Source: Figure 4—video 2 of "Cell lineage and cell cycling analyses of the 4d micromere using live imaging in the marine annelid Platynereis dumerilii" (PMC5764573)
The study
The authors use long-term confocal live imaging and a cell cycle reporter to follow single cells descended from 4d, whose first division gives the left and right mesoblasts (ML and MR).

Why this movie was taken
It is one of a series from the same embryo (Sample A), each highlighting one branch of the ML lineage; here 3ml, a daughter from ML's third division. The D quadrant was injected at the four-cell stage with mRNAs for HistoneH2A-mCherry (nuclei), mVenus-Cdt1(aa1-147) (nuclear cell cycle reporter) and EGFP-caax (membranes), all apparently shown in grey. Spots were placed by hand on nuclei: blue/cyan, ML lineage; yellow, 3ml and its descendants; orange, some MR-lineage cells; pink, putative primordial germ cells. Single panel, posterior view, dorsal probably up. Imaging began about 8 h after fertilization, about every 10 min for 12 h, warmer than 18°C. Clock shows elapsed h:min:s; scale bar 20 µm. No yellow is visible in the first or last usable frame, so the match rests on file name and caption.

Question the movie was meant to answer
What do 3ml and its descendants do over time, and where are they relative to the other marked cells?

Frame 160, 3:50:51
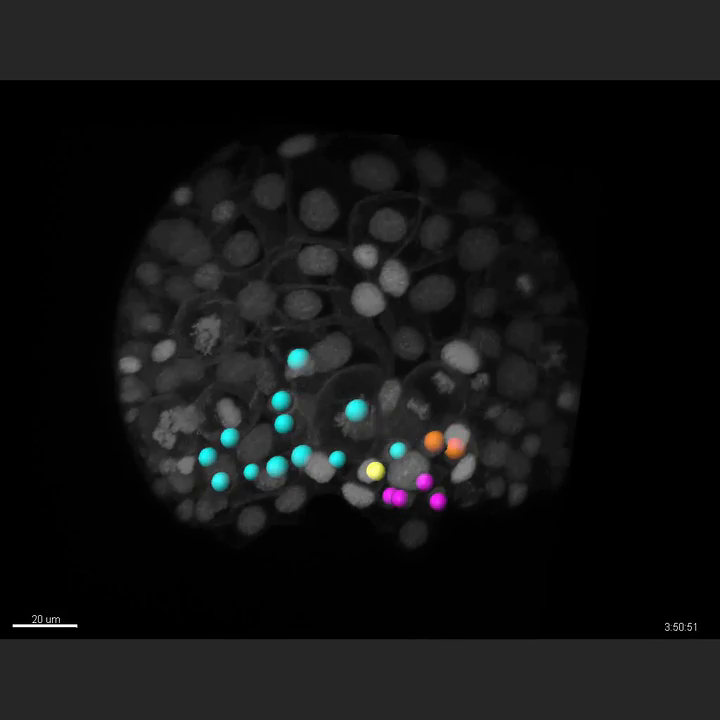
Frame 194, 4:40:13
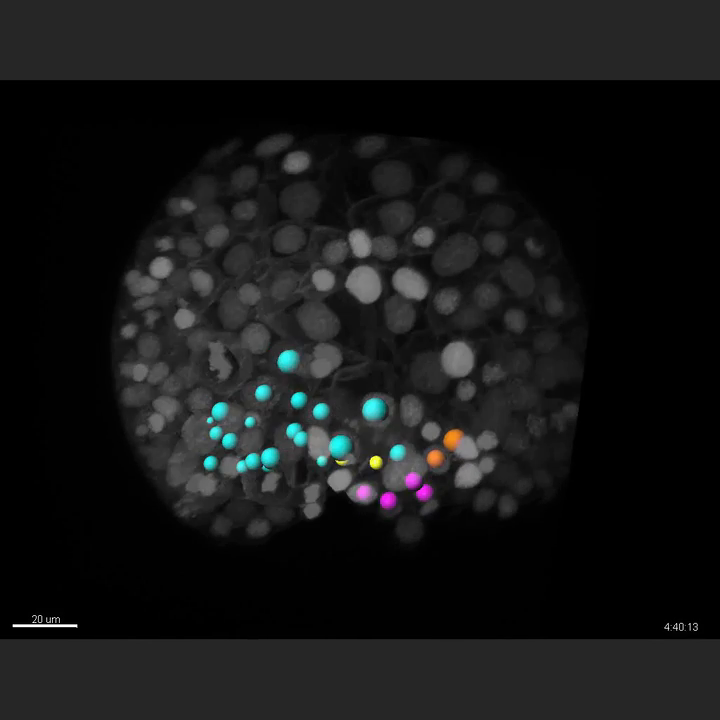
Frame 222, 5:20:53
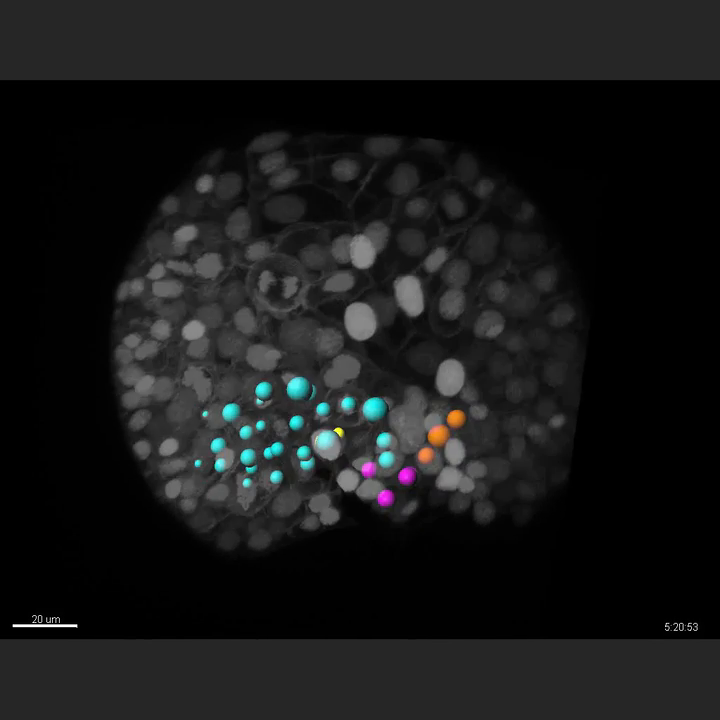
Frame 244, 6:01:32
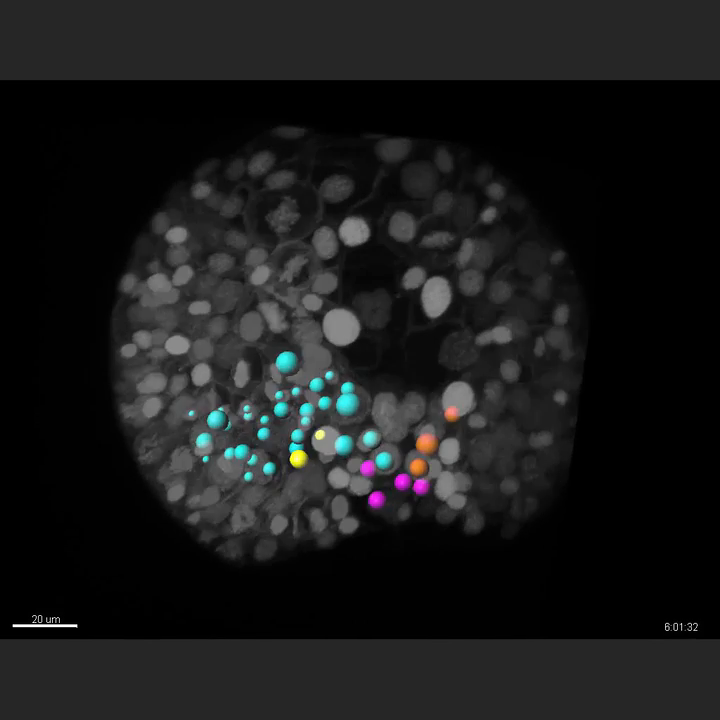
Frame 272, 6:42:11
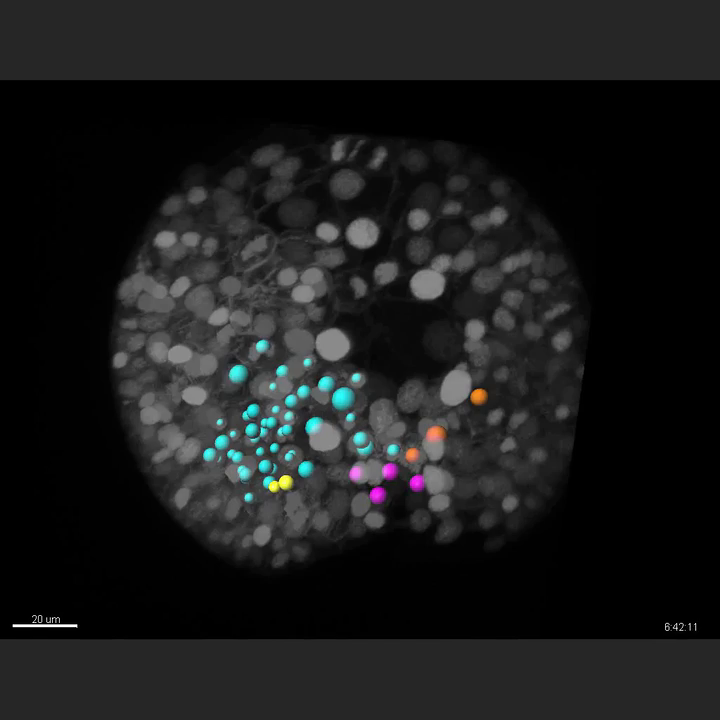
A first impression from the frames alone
A neighbouring pair of bright, undivided nuclei moves apart as a nucleus-poor dorsal territory opens between them. The notes do not mention this. Two bright, smooth, unmarked nuclei lie about 7 µm apart (projected, my estimate from the scale bar) near the dorsal midline at about 3:30. By about 6:00 they are roughly 30 µm apart. One lies against the dorsal edge of ML's clone and the other on the far side of a dark region with few nuclei. A third bright nucleus near the marked MR cells completes an arc around that region. Each can be followed as a single nucleus through most of the later frames while surrounding presumed ectoderm divides, though the second one's identity is less secure near the end. They also look somewhat larger later. They may be early-arrested or specialised cells carried apart by tissue spreading or by the exposure of deeper yolky cells. Nuclear enlargement without division could also mean endoreplication, but that is a guess. Shared grey channels leave open whether the brightness is chromatin or the Cdt1 reporter.

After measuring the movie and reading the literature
Early-arrested cells spread around the future anus
In this worm embryo two neighbouring cells that have just stopped dividing end up on opposite sides of the area that will become the anus, and with two similar cells they resemble the known four-cell ciliary band there, although cilia were not tested.

What could not be tested comes first. These movies hold no ciliary marker, no next-day follow-up of these cells and no usable 3D coordinates. The identity below is therefore inferred, and the force that separates the cells is unknown.

The observation itself holds. Two neighbouring nuclei, A and B, arise from adjacent mitoses at frame 112, so they are cousins; their mothers look like sisters (inferred). They close to about 10 um and then part to 31 um at frame 244 and 44 um at frame 390. That is one pair in one embryo. None of three followed nuclei (A, B, C) divides at the sampled times; B is less secure late. Only about 57 of 393 frames are distinct. The area does not widen evenly: after frame 154 the B-C distance stays near 26-33 um, so the gap opens mainly between A and B.

The grey display hides which reporter is bright; the colour original of the same embryo resolves it. In 3 of 3 nuclei green/red rises to about 1.5, and at one time A, B, C and D are the four greenest of 103 segmented nuclei, with two smaller ones close behind. Later the ratio falls somewhat, because green is at its ceiling while red rises. High, lasting mVenus-Cdt1 means arrest in G0/G1, as the paper showed for multiciliated cells. This supports the first reader's early arrest and gives no support for endoreplication, although late replication is not excluded. Of two sisters, B's loses Cdt1 at once while A's stays bright.

The authors label the dark territory 'Posterior end (future anus)'. By eye, Sample B has four large bright nuclei and one dorsal one around it, with extra bright nuclei earlier; Sample C has at least three in a saturated display.

The Platynereis telotroch is two pairs of multiciliated cells flanking the proctodeum (Starunov 2015), four cells in all. Number, place, symmetry and arrest fit; I put telotroch precursors at 60%, with other arrested posterior ectoderm as the main rival.

The source paper shows these nuclei in Figure 3 and names the territory, but does not mention the cells in the passages I read. Several figures and supplements were not opened. Known biology explains most of the finding. What is left is live timing: arrest in three nuclei, birth of two, separation of one pair. Following them to acetylated-tubulin staining, with a backtrace to 2d and an EdU pulse, would settle it.

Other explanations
1. Other early-arrested posterior ectoderm (paratroch III, gland, pigment or other pygidial cells). For: paratroch cells also hold high mVenus, and Sample B has extra bright nuclei. Against: number, position and early timing fit telotroch better. About 0.3.
2. Endoreplication. Against: no Cdt1 dip at about 10-min sampling while green was below its ceiling. Not excluded later: green is saturated and red rises. An EdU pulse is needed and was not possible. About 0.07.
3. Mesoderm or germ cells. Against: A and B arise from unmarked cells and carry no tracking spots; germ-cell mVenus is weaker. MR was only partly traced, so C is less secure. About 0.05.
4. Projection or rotation artefact. Against: A-B changes four-fold while B-C changes little after frame 154. True 3D distance was not measured. About 0.05.
5. Active migration versus passive carriage by opening tissue: cannot be separated; the cause is untested.

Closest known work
NEAREST: PMC4357181 (Starunov 2015, text passages opened; its Figure 2 was not viewed): telotroch of two pairs of multiciliated cells beside the proctodeum, in paired crescents round the future pygidial ectoderm. Same number, place and symmetry. Differs: fixed ciliary staining; no birth, cycle exit or movement in the passages read.
PMC5531833 (Veraszto 2017, passages opened): four posterior telotroch cells in younger larvae; later anatomy.
PMC5764573 (source, passages opened): prototroch and paratroch exit the cycle; future-anus label; these cells not described in what I read.
PMC6083724 (Nielsen 2018, passages opened): telotroch surrounds the anus and comes from 2d in the annelids studied; no live data.
PMC2949861 (Capitella fate map): search result only.
LEFT AS NEW: live timing of arrest in 3 nuclei, birth of 2, and separation of one pair, in one embryo.

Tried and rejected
Sister pair: rejected, A and B come from two adjacent mitoses. Brightness as chromatin alone: rejected by the colour ratios. Endoreplication: not supported, not excluded late. Nearly constant B-C spacing throughout: my first wording, withdrawn; it rises from about 19 to 30 um before frame 154. The 4.1 um value at frame 146 is a merge and was discarded. Lateral-view tracking: not possible, nuclei overlap at the rim.

